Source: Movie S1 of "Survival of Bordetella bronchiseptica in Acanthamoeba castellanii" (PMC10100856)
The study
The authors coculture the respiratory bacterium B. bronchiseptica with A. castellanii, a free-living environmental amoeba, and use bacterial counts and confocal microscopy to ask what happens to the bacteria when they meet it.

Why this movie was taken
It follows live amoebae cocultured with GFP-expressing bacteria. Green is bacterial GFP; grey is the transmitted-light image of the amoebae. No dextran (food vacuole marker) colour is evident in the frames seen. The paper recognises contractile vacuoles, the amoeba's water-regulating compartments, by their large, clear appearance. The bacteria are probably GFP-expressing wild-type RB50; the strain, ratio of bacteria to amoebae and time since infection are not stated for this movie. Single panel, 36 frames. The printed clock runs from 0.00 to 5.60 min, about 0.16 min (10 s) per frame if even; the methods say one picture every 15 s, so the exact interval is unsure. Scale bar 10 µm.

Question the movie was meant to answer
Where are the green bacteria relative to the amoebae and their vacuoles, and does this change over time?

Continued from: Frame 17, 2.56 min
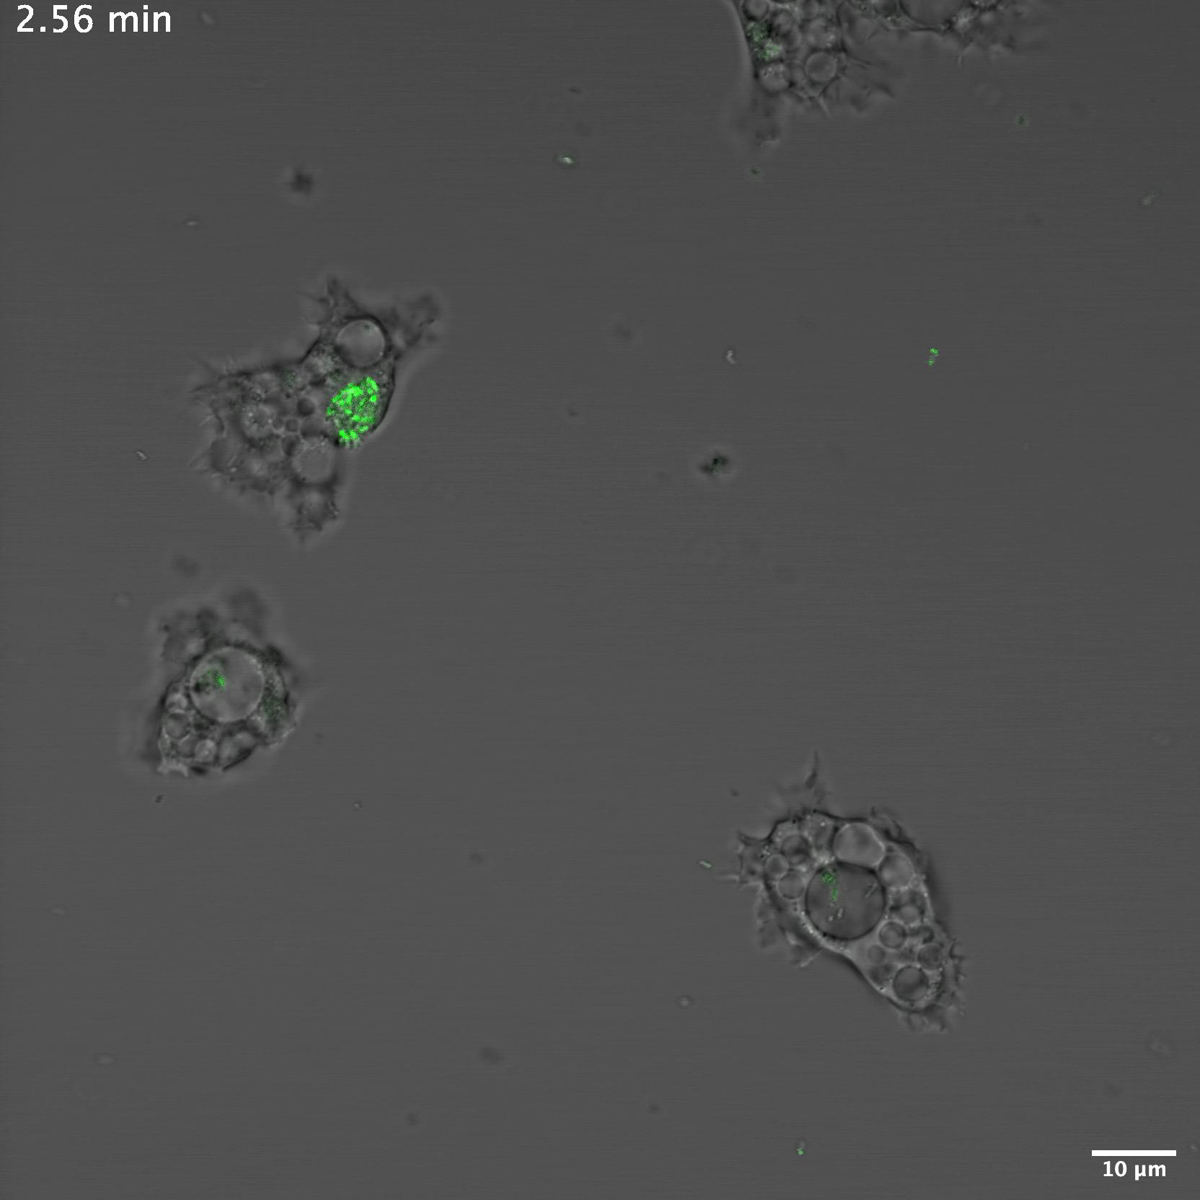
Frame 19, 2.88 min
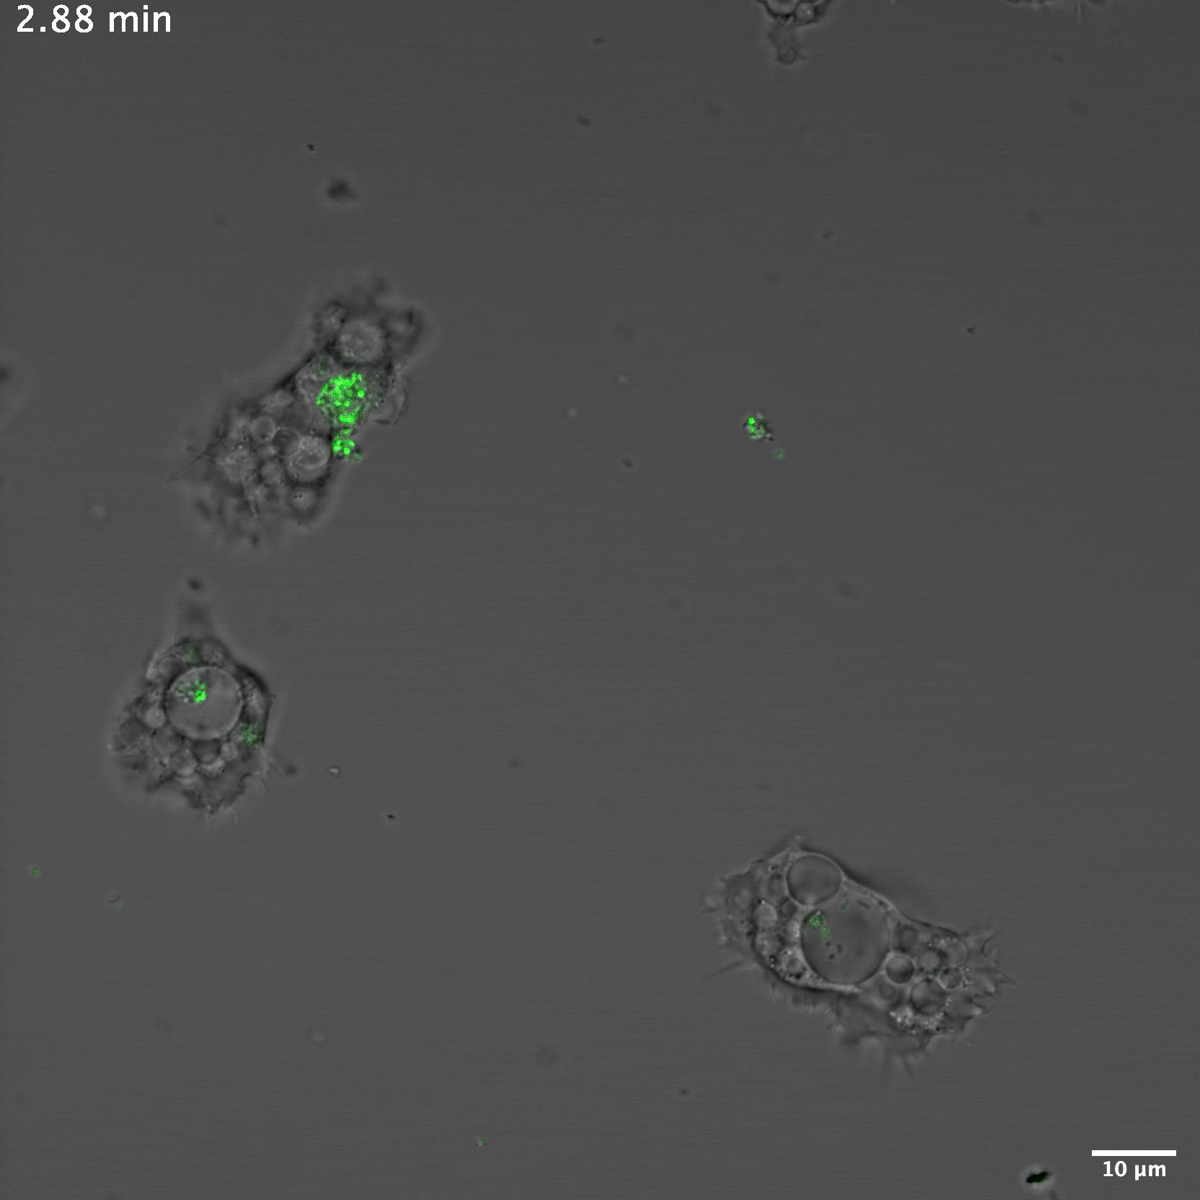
The rounded amoeba briefly pushes part of its bacterial cluster to, and apparently past, its margin. GFP-positive bacteria first bulge from the end of the cluster nearest the cell edge, then by 2.88 min form a separate clump about 3 to 4 µm across in a notch there. The main cluster shortens from about 8 to 6 µm, and GFP summed over both stays about the same, as expected if the clump came from it. The vacuole may be opening at the plasma membrane, with cortical contraction pressing bacteria out. However, the clump may still lie in a narrow pocket or pinched-off compartment, and one optical section cannot show whether membrane covers it.

The three-lobed amoeba reverses, crawling almost 4 µm with a spiny front opposite its recent protrusion. Its bacteria stay grouped in a vacuole still about 9 µm wide.

The upper amoeba stretches and fans out at one end. Its large vacuole widens from about 10 to nearly 11 µm across, from filling or flattening.

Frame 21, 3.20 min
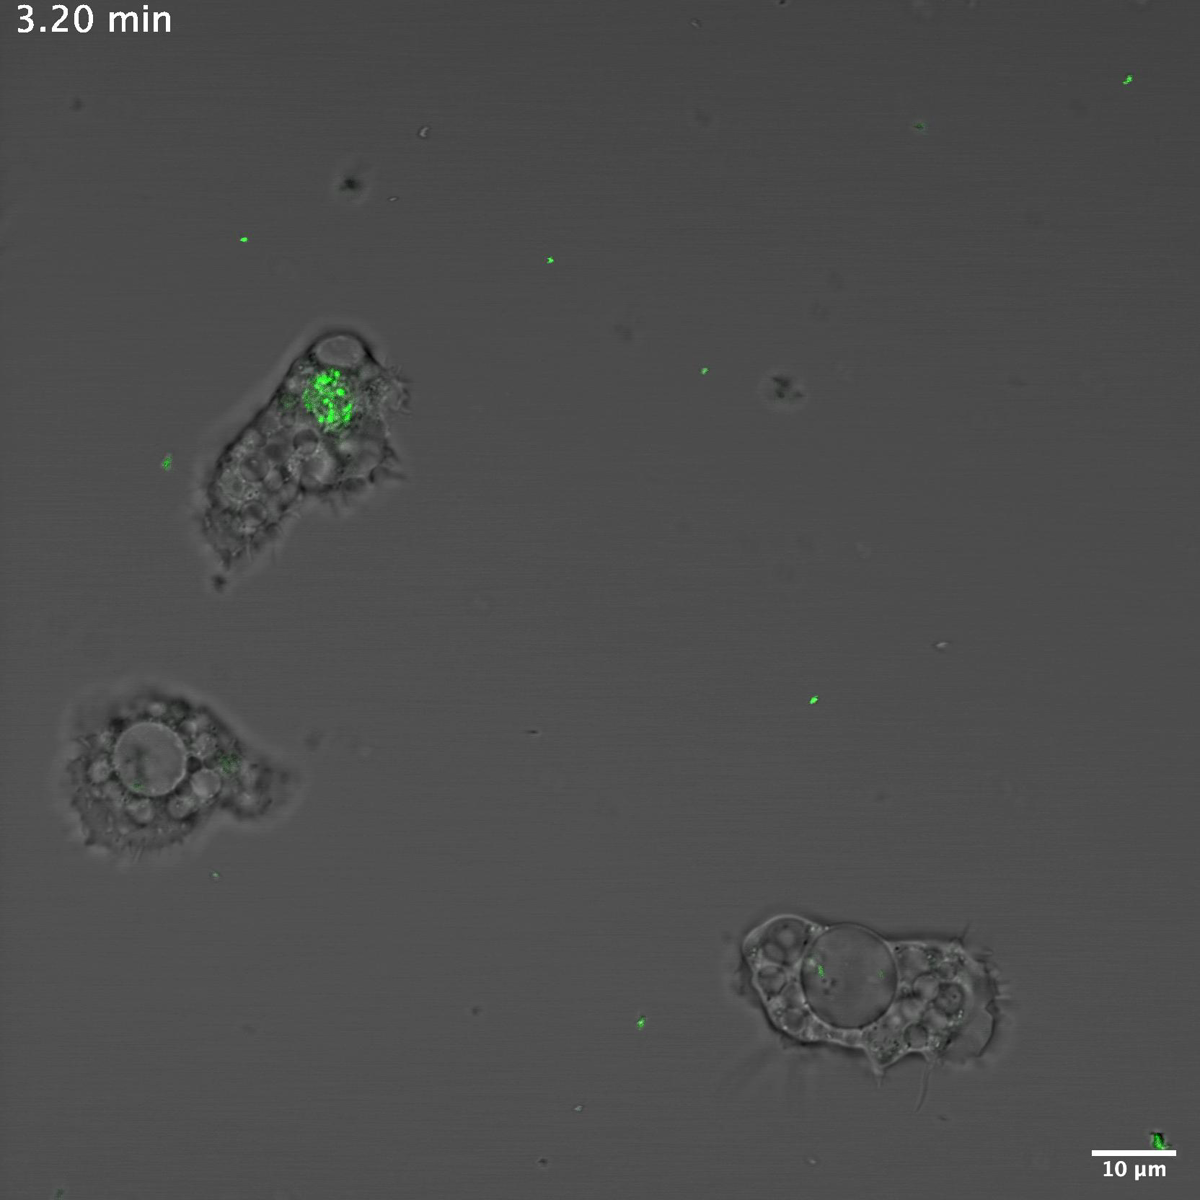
The rounded amoeba keeps most of its bacteria, and its small outlying clump is probably drawn back in or re-covered. At 3.04 min the clump lies against the main cluster in a narrow pocket of the margin, nearly joined to it, and by 3.20 min the cell has spread a broad, spiny lobe across the notch. The main cluster is about 6 by 7 µm, with only dim GFP beneath it, and summed GFP falls by about a fifth, as it would if the clump left focus or dispersed. Single bacteria now scattered across the field cannot be traced to it. The cell also withdraws its upper pseudopod, leaving its bacteria-free vacuole flattened against that end, while the opposite end tapers.

The three-lobed amoeba crawls almost 9 µm, leaving a narrow rear lobe. Its vacuole moves with it, still about 9 µm wide, as its bacteria fade, again most simply by leaving focus.

The upper amoeba touches a free rod with its acanthopodia at 3.04 min, but no uptake is visible. Its vacuole widens from nearly 11 to about 12 µm, now larger than at the start of the movie. Water may be collecting in it, as in a filling contractile vacuole, but the cell is also changing shape.

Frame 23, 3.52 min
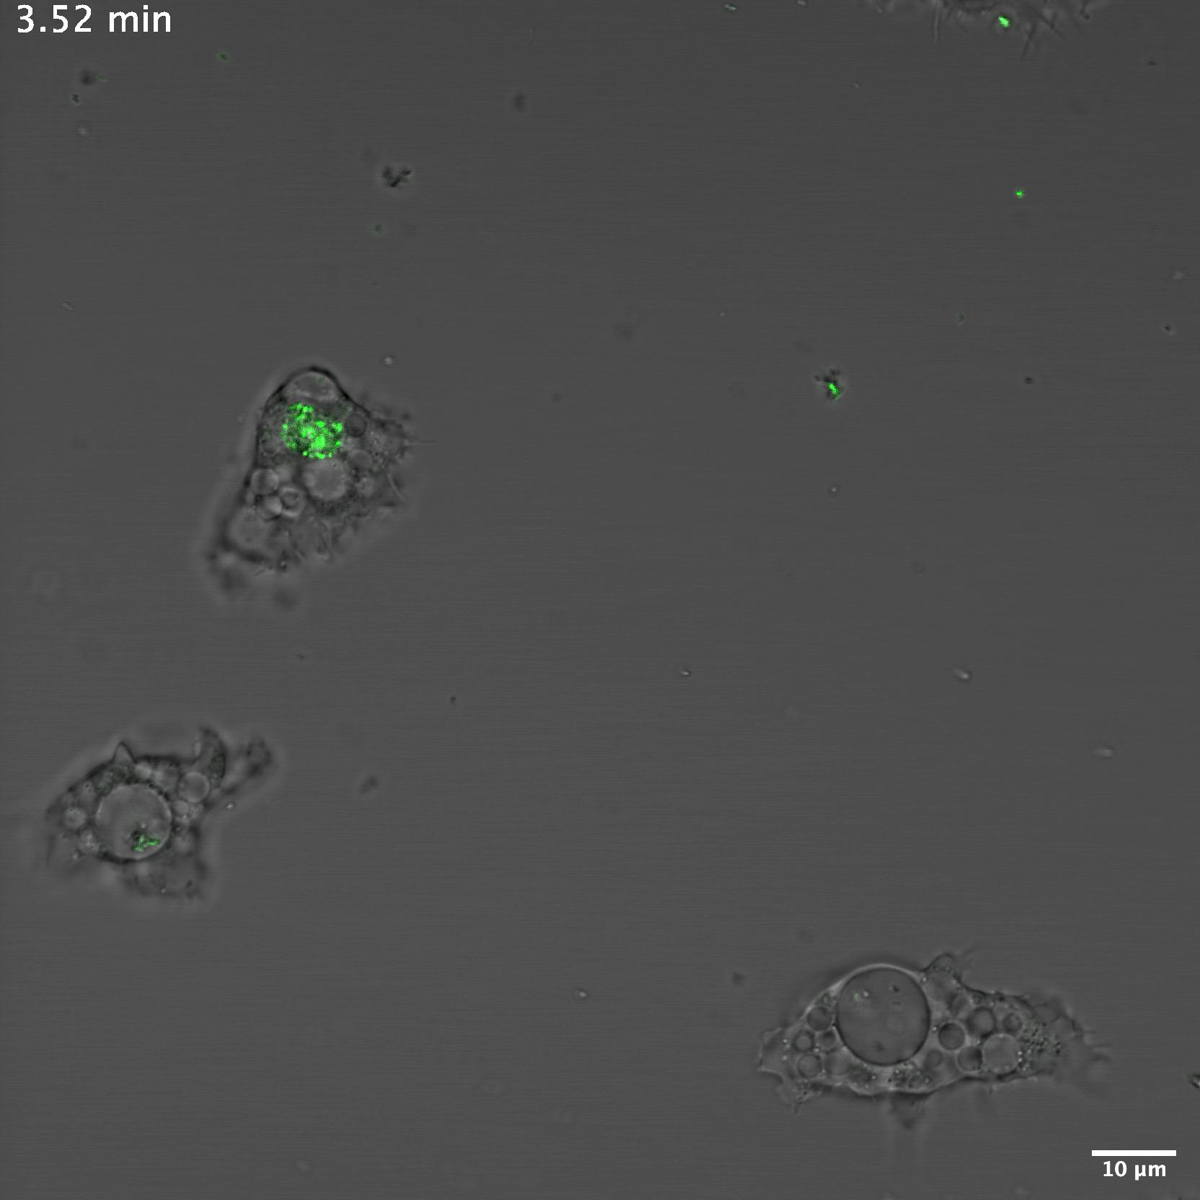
The rounded amoeba keeps its bacteria as it reshapes. It draws its cluster-bearing end in by about 4 µm and fills the hollow along its spiny side, probably by cortical contraction and actin assembly respectively. The GFP-positive cluster moves along by a similar distance and is slightly wider, about 7 by 7.5 µm. No separate clump reappears, and summed GFP recovers most of its fall since 2.88 min, which fits the clump having rejoined the cluster, although rotation or focus could do the same.

The three-lobed amoeba carries its vacuole almost 8 µm while its rear lobe first stretches, then thins. Several rods become distinct near the wall of the vacuole, which is still about 9 µm wide, so the fading at 3.20 min was again probably loss of focus rather than killing or escape.

The upper amoeba pushes a tapered, spiny front about 12 µm ahead, outpacing its rear and lengthening the cell. Its vacuole remains about 12 µm wide without further growth or collapse, while GFP inside fades to barely visible specks. Another spiny amoeba enters view with a bright bacterium at its margin, but uptake cannot be judged.

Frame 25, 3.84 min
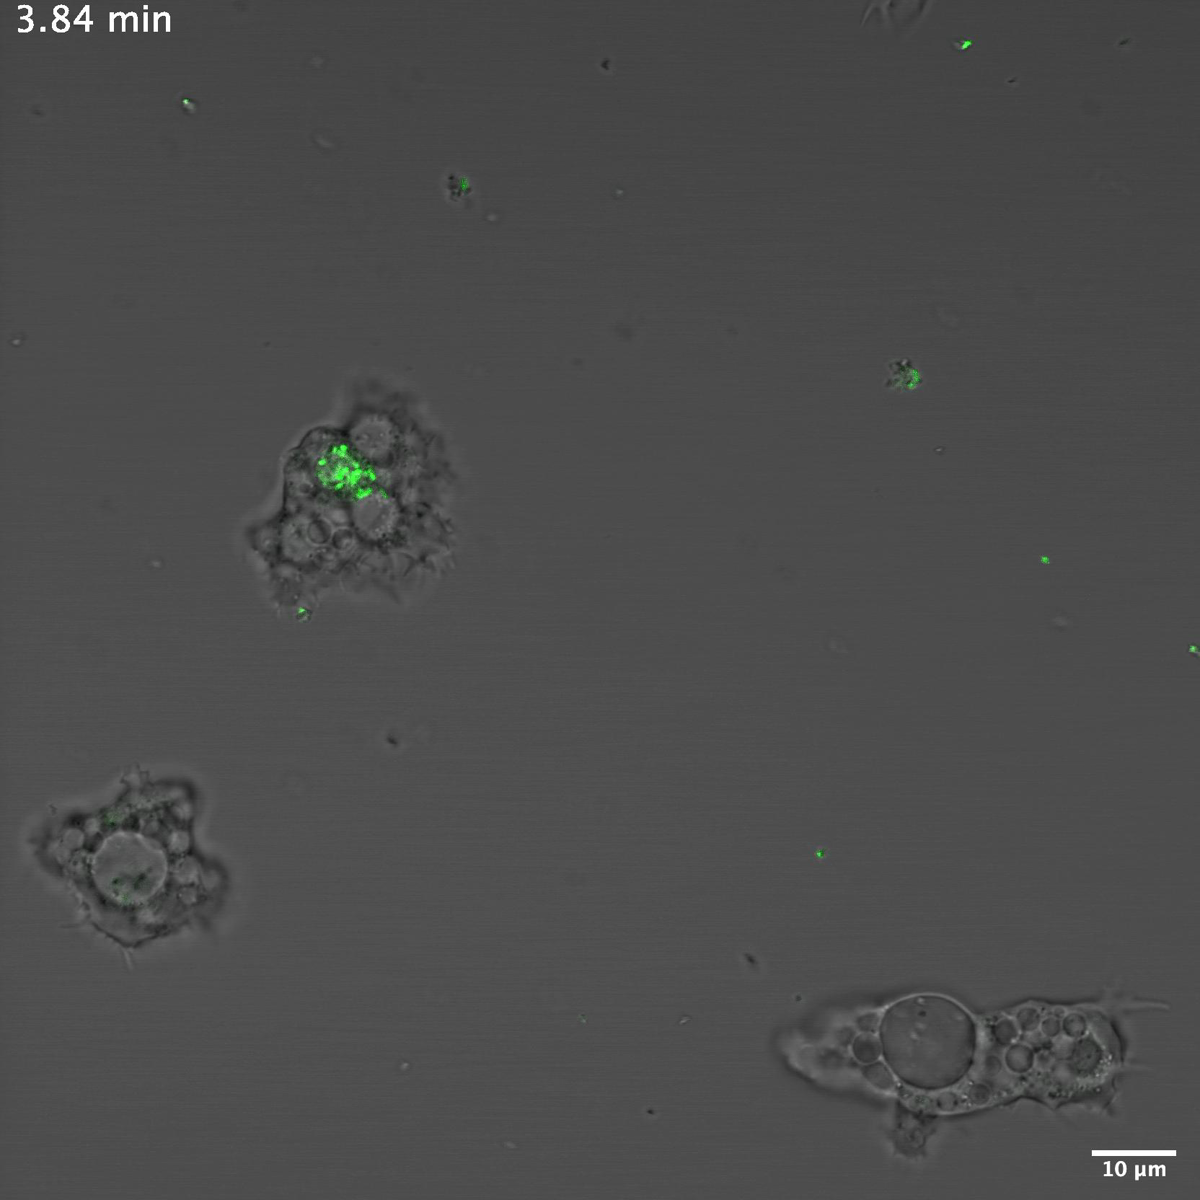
The rounded amoeba is turning again, probably by assembling actin in a new front. It draws in its tapered end, moves its clustered bacteria about 6 µm, and fans out a spiny lobe beside them, with a clear, bacteria-free vacuole inside. The GFP-positive cluster changes from rounded to tailed, lying against another clear vacuole. The cytoplasm probably squeezes the cluster, though the tail could occupy an adjoining compartment; nothing shows transfer. A bright bacterium touches the cell's opposite margin, but no cup encloses it.

The three-lobed amoeba withdraws its rear lobe by almost 10 µm and rounds up. Inside its unchanged, 9 µm vacuole, GFP fades to haze while dark particles persist, fitting bacteria out of focus, although dead bacteria or debris could look similar. Dim GFP also lies outside that vacuole, possibly in digestive compartments.

The upper amoeba moves its vacuole forward about 6 µm, still 11 to 12 µm wide with no discharge. The bacterium beside the newly arrived amoeba apparently remains free as that cell leaves view.

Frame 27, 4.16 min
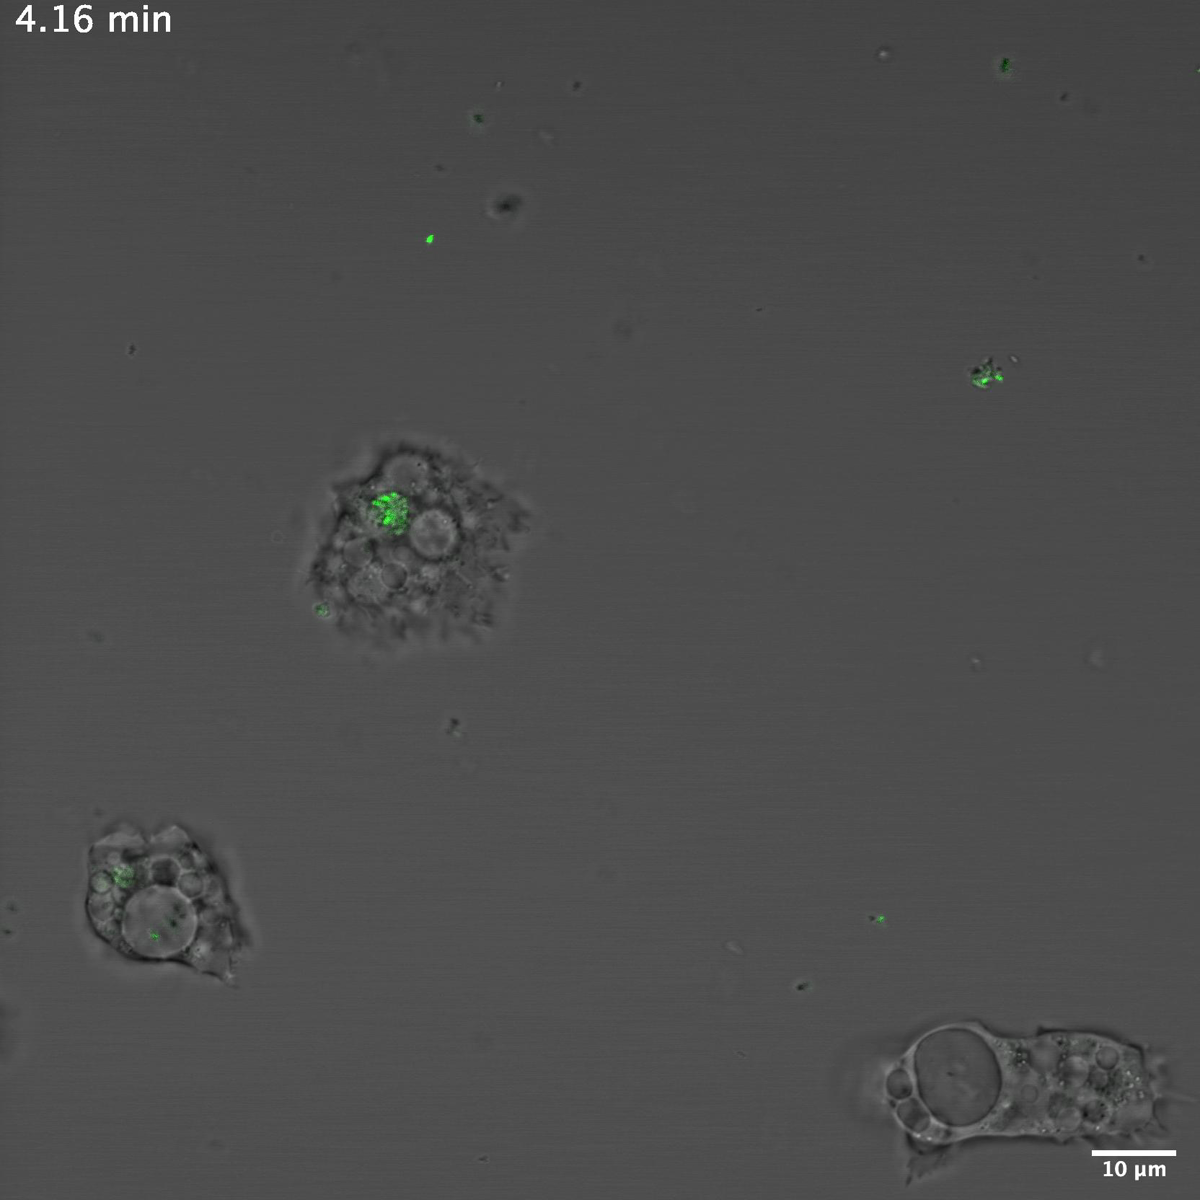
The upper amoeba draws in its rear while keeping its large vacuole. The tapered tail shortens by about 10 µm relative to the vacuole, probably through cortical myosin II contraction, leaving the vacuole near the blunt rear edge. It deforms from round to about 10 by 12 µm without discharging. Bright GFP-positive rods appear just inside its wall at 4.00 min and then vanish, fitting passage through focus.

The rounded amoeba's cluster passes from tailed to two-lobed to compact, about 5 µm across, without visible release. Its GFP-positive area falls by half, from about 32 to 15 µm², so much of the cluster has probably moved above or below the optical section. The bacterium at its margin barely moves while the cell shifts about 6 µm past it, so it is probably free rather than attached.

In the three-lobed amoeba, dim GFP sharpens into a distinct small compartment beside the unchanged 9 µm vacuole, supporting bacteria or digested remains in a separate compartment.

All three cells shift the same way by roughly 5 to 7 µm. Free particles do not share that path, so simple sample drift is an unlikely full explanation, though some may add to the crawling distances.

